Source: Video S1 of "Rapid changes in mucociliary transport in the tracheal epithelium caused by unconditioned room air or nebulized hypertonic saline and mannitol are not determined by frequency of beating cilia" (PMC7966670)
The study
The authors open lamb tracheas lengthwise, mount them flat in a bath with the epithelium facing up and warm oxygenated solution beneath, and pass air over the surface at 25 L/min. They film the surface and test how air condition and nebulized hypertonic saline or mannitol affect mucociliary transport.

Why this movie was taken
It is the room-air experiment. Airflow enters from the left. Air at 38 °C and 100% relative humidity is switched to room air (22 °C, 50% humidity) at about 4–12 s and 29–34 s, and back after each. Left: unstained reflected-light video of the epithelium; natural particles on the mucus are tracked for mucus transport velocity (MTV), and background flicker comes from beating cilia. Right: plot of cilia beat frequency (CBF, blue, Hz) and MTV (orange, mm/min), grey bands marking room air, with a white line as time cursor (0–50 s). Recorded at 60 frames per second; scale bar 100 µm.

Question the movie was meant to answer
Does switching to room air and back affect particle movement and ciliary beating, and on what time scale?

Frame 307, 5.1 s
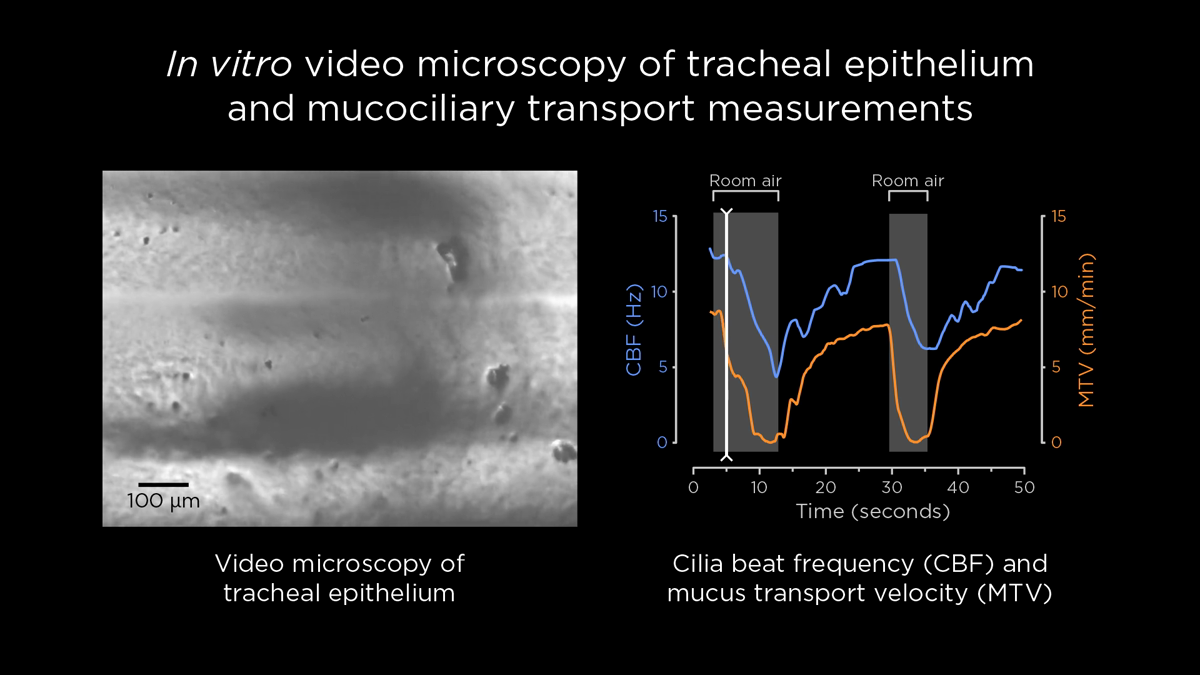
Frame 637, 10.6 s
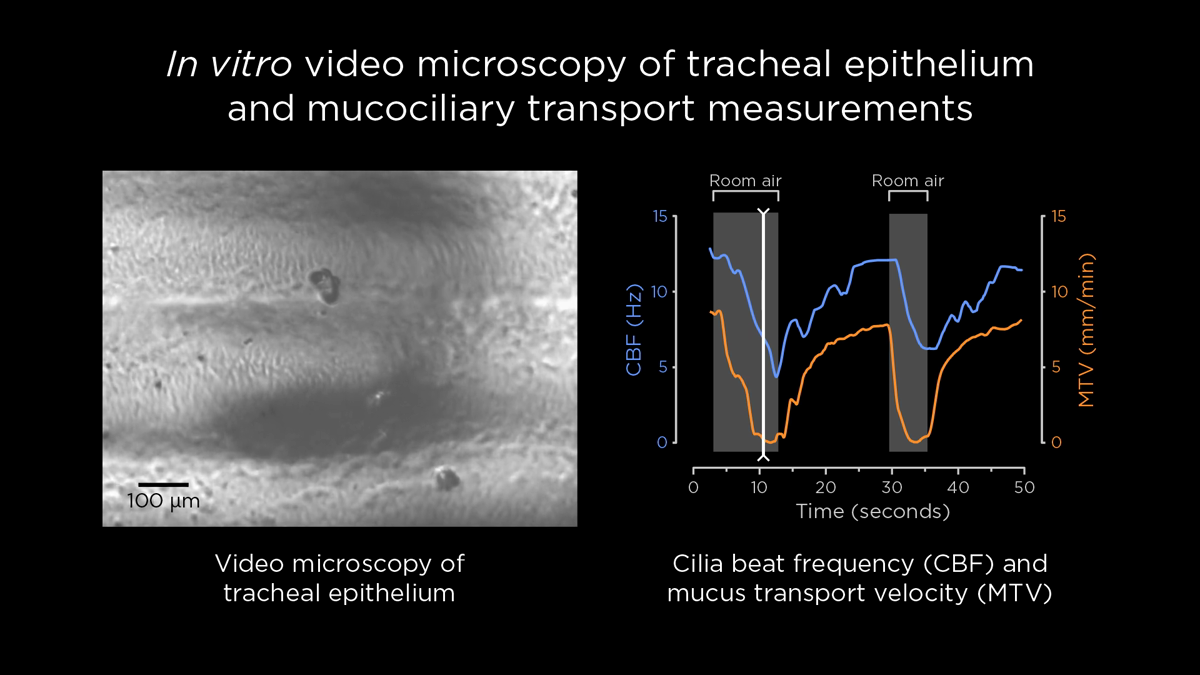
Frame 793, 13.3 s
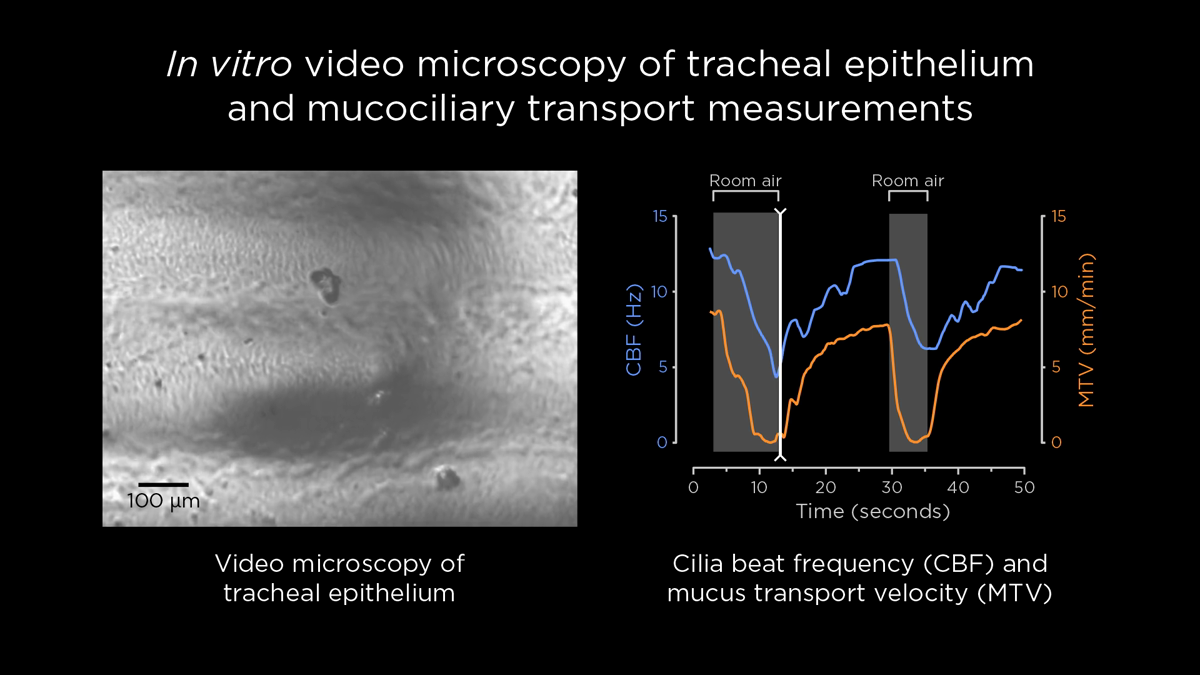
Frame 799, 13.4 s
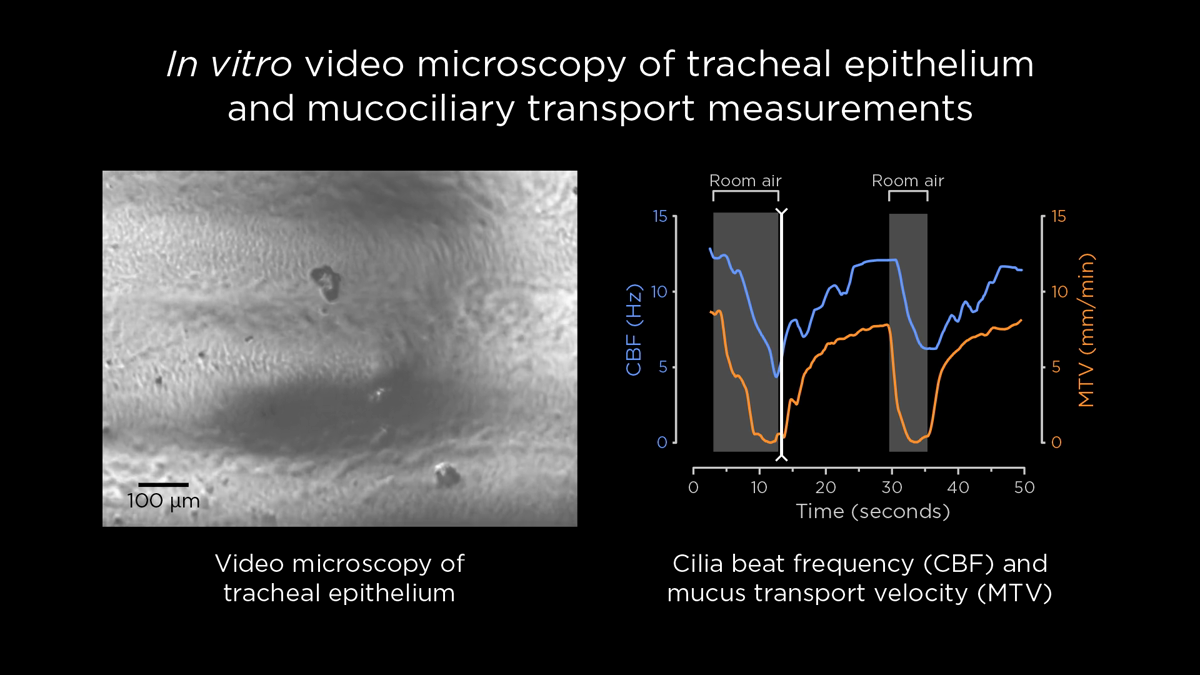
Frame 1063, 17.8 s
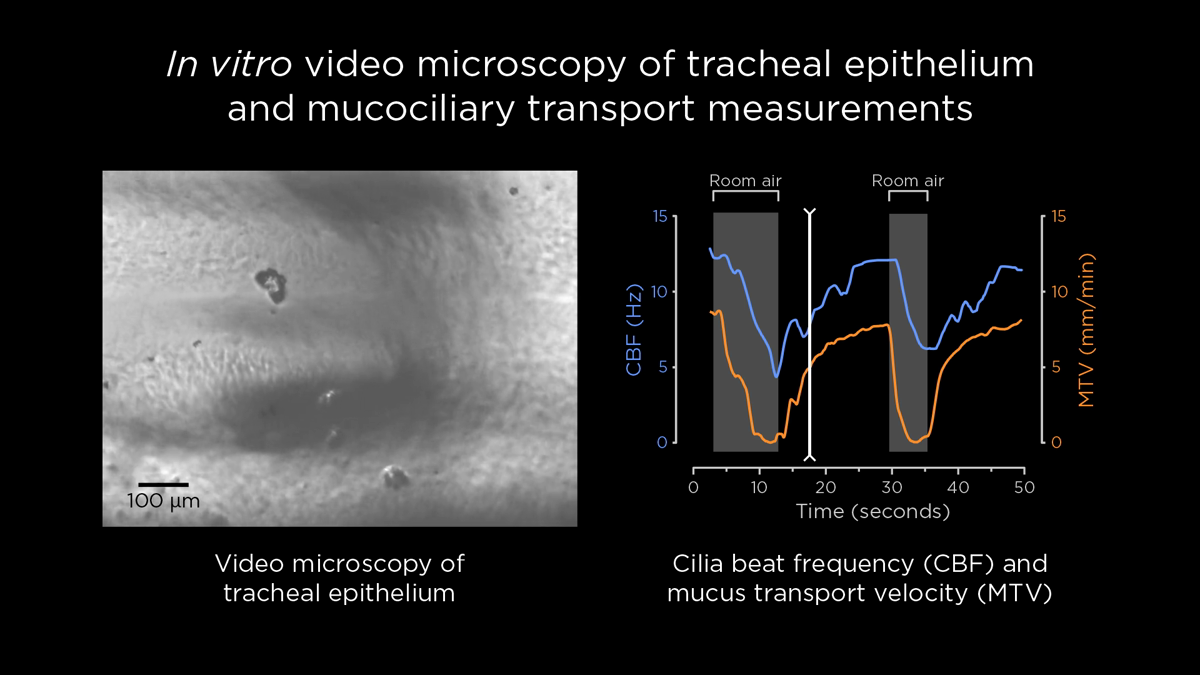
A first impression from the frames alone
Transport and beat rate trace a hysteresis loop: the same CBF can mean full transport or none. The particles halt with plotted CBF near 8.4 Hz in the first exposure and near 10 Hz in the second. During recovery they move at about 4-6 mm/min at 8-10 Hz, and they restart in the second recovery at about 6.2 Hz. A second state variable besides beat rate is therefore needed, such as surface water, mucus stiffness, periciliary depth or stroke amplitude. Beat frequency alone would miss a complete clearance failure. Part of the loop could come from CBF averaging and the plot's time offset, but the halt near 10 Hz is large compared with those.

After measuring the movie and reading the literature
Beat-rate loop is mostly a timing artefact
In one of two dry-air exposures of a lamb windpipe the plot suggests mucus stops at a high ciliary beat rate and restarts at a low one, but the plotted rate lags the video, and re-measured flicker gives about 7 beats per second at both moments.

When room air replaces warm humid air, particles on the lamb trachea stop within seconds and later restart. The first reader saw that plotted beat frequency is higher at the stop than at the restart and inferred a second state variable. The displayed numbers are real, but the inference does not follow from them.

Three limits come first. Beat rate under moving mucus could not be measured. The first exposure gave no local restart value. Water, mucus and stroke amplitude were not measured at all.

I tracked five particles. They stop at 9.1 and 31.6 s and restart at 15.8 and 36.4 s. Plotted CBF at these times is 8.3 and 7.9 Hz in the first exposure, 10.3 and 6.2 Hz in the second. The wide stop/start loop is therefore in one exposure of two, in one trachea.

The plot's clock is off. The supplement computes CBF from the preceding 2.1 s and stamps it on the last frame; the plotted line starts at 2.42 s, as that predicts. Shifting CBF by half a window narrows the second loop from 4.1 to 1.3 Hz; 1.5 s closes it; 2 s reverses it. The plotted MTV is misaligned too, by up to 2 s in the first recovery.

Flicker in short centred windows, over patches where cilia stayed visible, gives about 6.9 Hz as particles stop in the second exposure and 6.6-7.0 Hz as they creep again. A simulated control was recovered within 0.2-0.4 Hz. In the first exposure patches read near 8 Hz just after the stop.

I then simulated tissue in which speed depends on beat rate alone. End-stamped processing produced second-exposure loops of 3.8-5.1 Hz at 1-3 mm/min, against 4.5-4.8 plotted; centre-stamped processing of the same signal mostly removed them. Three results do not fit cleanly. One assumed curve gives too small a loop at 0.5 mm/min in five of six runs. The plotted fall is later than simulated. The first exposure's stop/start width is smaller than predicted. Hand-guided peak fitting and the misaligned plot may account for these, which is inference.

Flicker also vanishes outside longitudinal streaks as mucus halts, partly because mucus texture stops; the paper marks 63% active area.

The source already reports that transport falls before CBF and credits surface-liquid properties. The same end-stamping may inflate its reported delay by about a second (inference from simulation; its other six tracheas were not available). A history effect of about 1 Hz remains possible. Reanalysis of the original 60 fps recording would settle it.

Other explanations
1. Real hysteresis from a second variable, about 15% as the main cause. For: the paper says debris leaves focus as transport slows; 1.3 Hz survives the nominal half-window shift; patches near 8 Hz just after halt 1; plotted CBF lags more than simulated. Against: local stop and restart agree within about 0.4 Hz in the one exposure where both are readable. Also, at 14.2-14.6 s in recovery 1 some lower patches read 7.4-7.8 Hz with mucus halted, so high beat without transport occurs on both branches.

2. Patchy loss of ciliary flicker, with CBF reporting the survivors; about 50% as a contributor. For: flicker is lost outside streaks in step with the halt; Fig. 7 marks 63% active area. Against: moving mucus texture itself flickers, and dark or defocused tissue can hide beating. It would explain no transport at about 6 Hz, not a direction-dependent loop.

3. Peak-fit errors with hand-placed guides; about 60% as a contributor. For: the 4.5 Hz dip at 12.5 s is absent locally; plotted lag exceeds the simulated one. Against: patch mask and whole-field region differ, and aliasing prevents a full check.

4. Airflow drag: under 5%. Flow is stated constant at 25 L/min; image jolts at 13.1-13.2 and 35.1 s are brief.

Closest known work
Nearest opened: PMC7966670 (source). Same: transport stops while CBF is still high, and a second-variable interpretation. Differs: no loop, no separation of window lag. What is left as new is only the timing critique of this one movie.
PMC10258716 (passages opened): sheep trachea with surface-liquid height, MTV and CBF; says the MTV-CBF relation is absent in hypertonic saline and in cooler drier flow; no stop/restart loop in the passages read; its supplement not opened.
PMC10827508 (passages opened): nasal polyps have lower transport at similar CBF; steady state.
PMC8827335 (passages opened): CBF and transport in six species including sheep, controlled climate, no air switching.
PMC11444503 (abstract opening only): metachrony and transport.
PMC10392678 (abstract opening only): dry air thins the periciliary layer.

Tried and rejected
Local CBF during transport: swamped by mucus texture; band-edge peaks (9.46 Hz) and ridge ratios near or below 1 discarded. Nine-block cross-correlation under-reads low-contrast blocks; used only to support that nothing moved before about 15.4 s in recovery 1. Splices: brief jolts at 13.1-13.2 and 35.1 s near the end of the grey bands; no particle jumped and no identical kept frames. Fixed 2 s shift over-corrects. Simulation of exposure 1 does not match its stop/start width. Other movies: aerosol artefacts, 5 fps decoded, no room air. Seven searches showed no paper on such a loop or its lag artefact in the titles and abstract openings returned.

